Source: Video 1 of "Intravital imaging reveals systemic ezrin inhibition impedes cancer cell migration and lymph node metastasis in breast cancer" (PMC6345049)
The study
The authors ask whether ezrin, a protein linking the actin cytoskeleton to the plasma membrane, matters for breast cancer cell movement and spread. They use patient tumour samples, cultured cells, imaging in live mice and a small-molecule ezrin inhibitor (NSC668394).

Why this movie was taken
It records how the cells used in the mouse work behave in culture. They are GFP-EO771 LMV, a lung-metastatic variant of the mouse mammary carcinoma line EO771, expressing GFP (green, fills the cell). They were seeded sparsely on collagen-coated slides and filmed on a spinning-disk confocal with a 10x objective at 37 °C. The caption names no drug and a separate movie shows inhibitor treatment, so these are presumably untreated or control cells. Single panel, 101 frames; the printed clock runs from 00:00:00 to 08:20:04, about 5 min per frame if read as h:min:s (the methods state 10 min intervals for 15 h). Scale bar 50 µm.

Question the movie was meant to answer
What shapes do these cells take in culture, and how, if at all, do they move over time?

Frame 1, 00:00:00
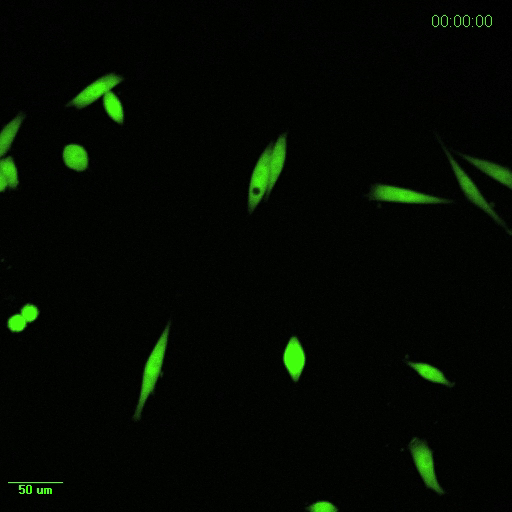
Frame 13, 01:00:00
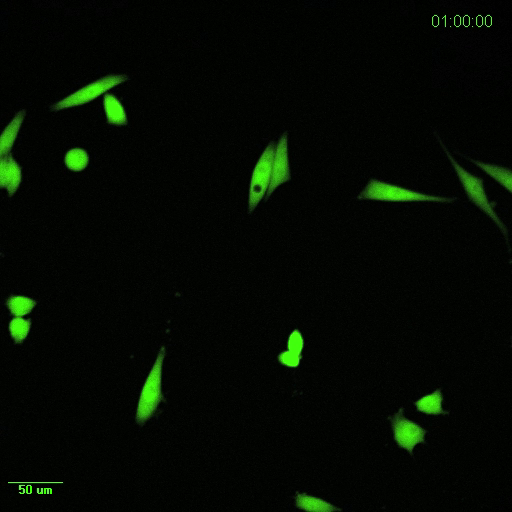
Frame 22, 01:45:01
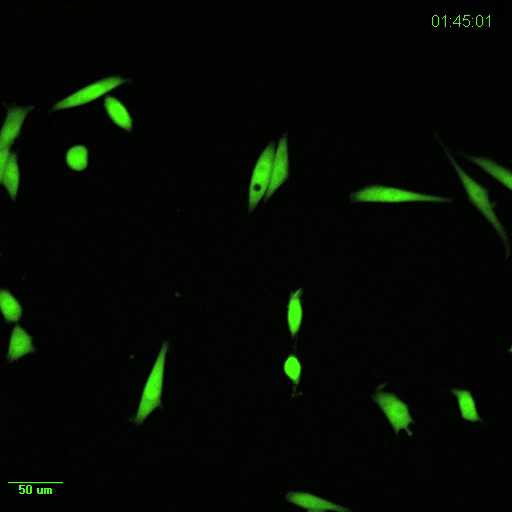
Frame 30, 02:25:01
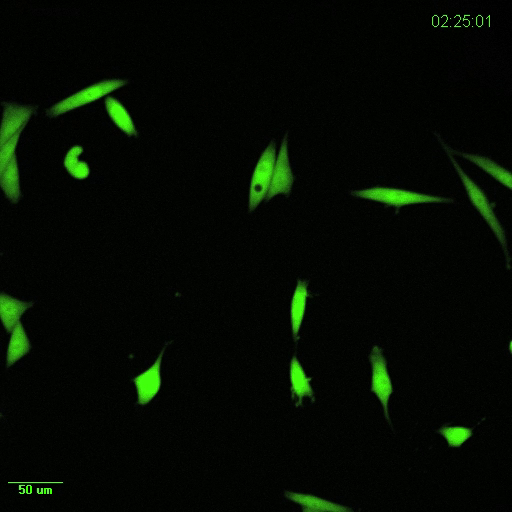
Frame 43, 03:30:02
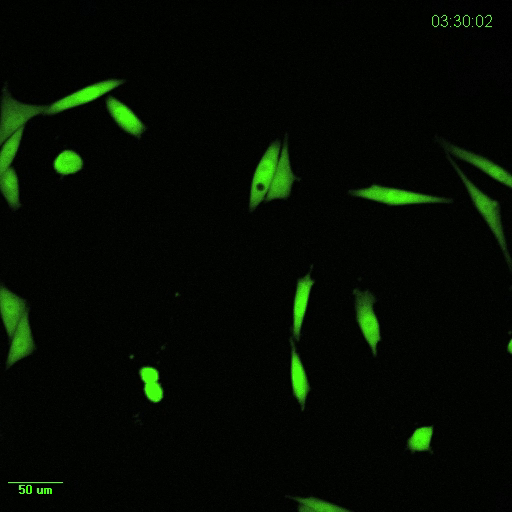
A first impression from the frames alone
A long-rounded cell forms one-sided, shifting lobes, re-merges and respreads as one elongated cell. Seen: the cell is nearly round at the start and spherical until about frame 21. It is C-shaped at frame 23, multi-lobed at 26 and C-shaped again at 29-32. It is a single body by 35-38, flattens by 46 and lengthens steadily into one broad spindle by 101. Known: a long mitotic arrest followed by furrow regression or multipolar furrowing can leave a tetraploid, binucleate or multinucleate cell. Inference: the transient third lobe makes a multipolar or asymmetric furrow worth considering, alongside simple blebbing or mitotic slippage. Survival and respreading for over 4 h argue against immediate death. If this is common, untreated cells of this metastatic variant could generate genome-doubled cells.

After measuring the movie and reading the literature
Round tumour cell splits into lobes, then re-merges
In a film of mouse breast cancer cells, one cell stayed round at least three times longer than neighbours that divided, wobbled between unequal lobes for under an hour, then became one round cell again and spread out alive, which is probably a failed cell division although its chromosomes could not be seen.

When an animal cell divides it rounds up, pinches in the middle and spreads as two daughters. In this film one cell of four with a visible outcome does not. The decisive test, seeing its chromosomes or nuclei, could not be made: GFP fills the cell, and I could not count nuclei in the final spindle.

What is seen is solid. The cell is a smooth sphere for 17 frames, about 80 minutes by the printed clock; by the same criterion five cells that pinched in the two culture films were round for 0-5 frames. One upper neighbour was still round after 6 frames when the film ended. The cell then notches on one side and becomes a shifting, two- to three-lobed body for about ten frames. The area share of its upper lobe jumps 0.58, 0.33, 0.69, 0.33, 0.55, 0.64, 0.45, against 0.42-0.55 in three controls, except that one control reached 0.37 while spreading. The neck went no lower than 8 µm; two neighbours that separated reached 4.3 and 2.5 µm. The cell then rounds at its earlier diameter, 23.2 against 22.8 µm, so half of it was not lost. It spreads and survives for five hours.

My best explanation, at about 60 %, is a delayed division whose furrow collapsed. One measurement goes against a doubled cell: its final area is only about 1.3 times that of one lower-left daughter. It was also compact from the first frame, so a loosely attached cell that blebbed and re-attached, or exit from mitosis without separation, remains possible. Brief third lobes occur in neighbours too, so the multipolar idea has no specific support.

Video 2, with ezrin inhibitor, holds a related event: one pair, presumed sisters, merges into a large cell with two visible nuclei, while two other events stayed two. One event per film says nothing about frequency or drug effect.

The authors used the assay for migration and counted mitotic events without scoring how divisions ended; S2 and S4 do not bear on it. The biology is known: myxofibrosarcoma cells were filmed starting to pinch, reversing and ending with two nuclei (PMC2669054), and halves of dividing cells in tumour spheroids moved and became one round cell within about an hour (PMC5438690). What is left as new is one example in this line. A chromosome label and a count of many divisions would decide whether it matters.

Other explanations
1. Mitotic slippage with blebbing, no chromosome separation: about 16 %. For: long rounding, one final cell. Against: abrupt two-lobed furrow-like shape for about 10 frames. Needs a DNA label.
2. Non-mitotic, poorly attached or stressed cell that rounded, blebbed and re-attached: about 18 %. For: compact from frame 1, seeded about 2 h before imaging, final area not doubled, and one Video 2 cell stays round all film without dividing. Against: still, smooth sphere followed by sudden large lobes and spreading, in the order seen in dividing neighbours.
3. Multipolar division that collapsed: about 5 %. For: brief third lobe. Against: such lobes occur in neighbouring two-way divisions.
4. Two overlapping daughters, or one lost: about 1 %. Against: sphere size unchanged, one connected object throughout.
5. Apoptosis: unlikely, over 5 h of survival and spreading after re-rounding.

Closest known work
Nearest: PMC2669054 (passages read): myxofibrosarcoma lines filmed live; cells round, start to furrow, constriction stops and reverses, one binucleate cell results. Same sequence; differs in tumour type, with nuclei visible.
PMC5438690 (passages read): mouse mammary TSA/pc and other spheroids; the two halves move and become one round cell within about an hour; binucleate cells also counted in 2D. Differs in being 3D.
PMC6933522 (passages read): CLIC4/CLIC1 act with ezrin; double knockout gives polar blebbing, furrow regression and reunion of daughters; 3.0 % of control cells multinucleate. Genetic cause.
PMC8065111 (passages read): states that unequal pressure between halves destabilises the furrow. Possible mechanism for the swing, untested here.
PMC6721694, PMC4891019, PMC13325660: abstracts in search only.
LEFT AS NEW: one example in EO771-LMV, with prolonged rounding and a measured lobe swing. Two searches found no EO771 report.

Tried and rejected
Nucleus counting in the subject by flattening and 3-frame averaging: no reliable nuclei, though two are seen in the Video 2 merged cell. Ploidy from GFP brightness: rejected for saturation and varying expression. Final area as a sign of doubling: came out against. Third lobe as proof of a multipolar furrow: neighbours show it. Lobe fractions in Video 2 right: segmentation failed among touching cells. First crops missed the cell, redone; a script failed, rerun; tracking merged objects for some controls in a check, replaced by tight crops in a check. Failure rate or drug effect: rejected, one event per film.

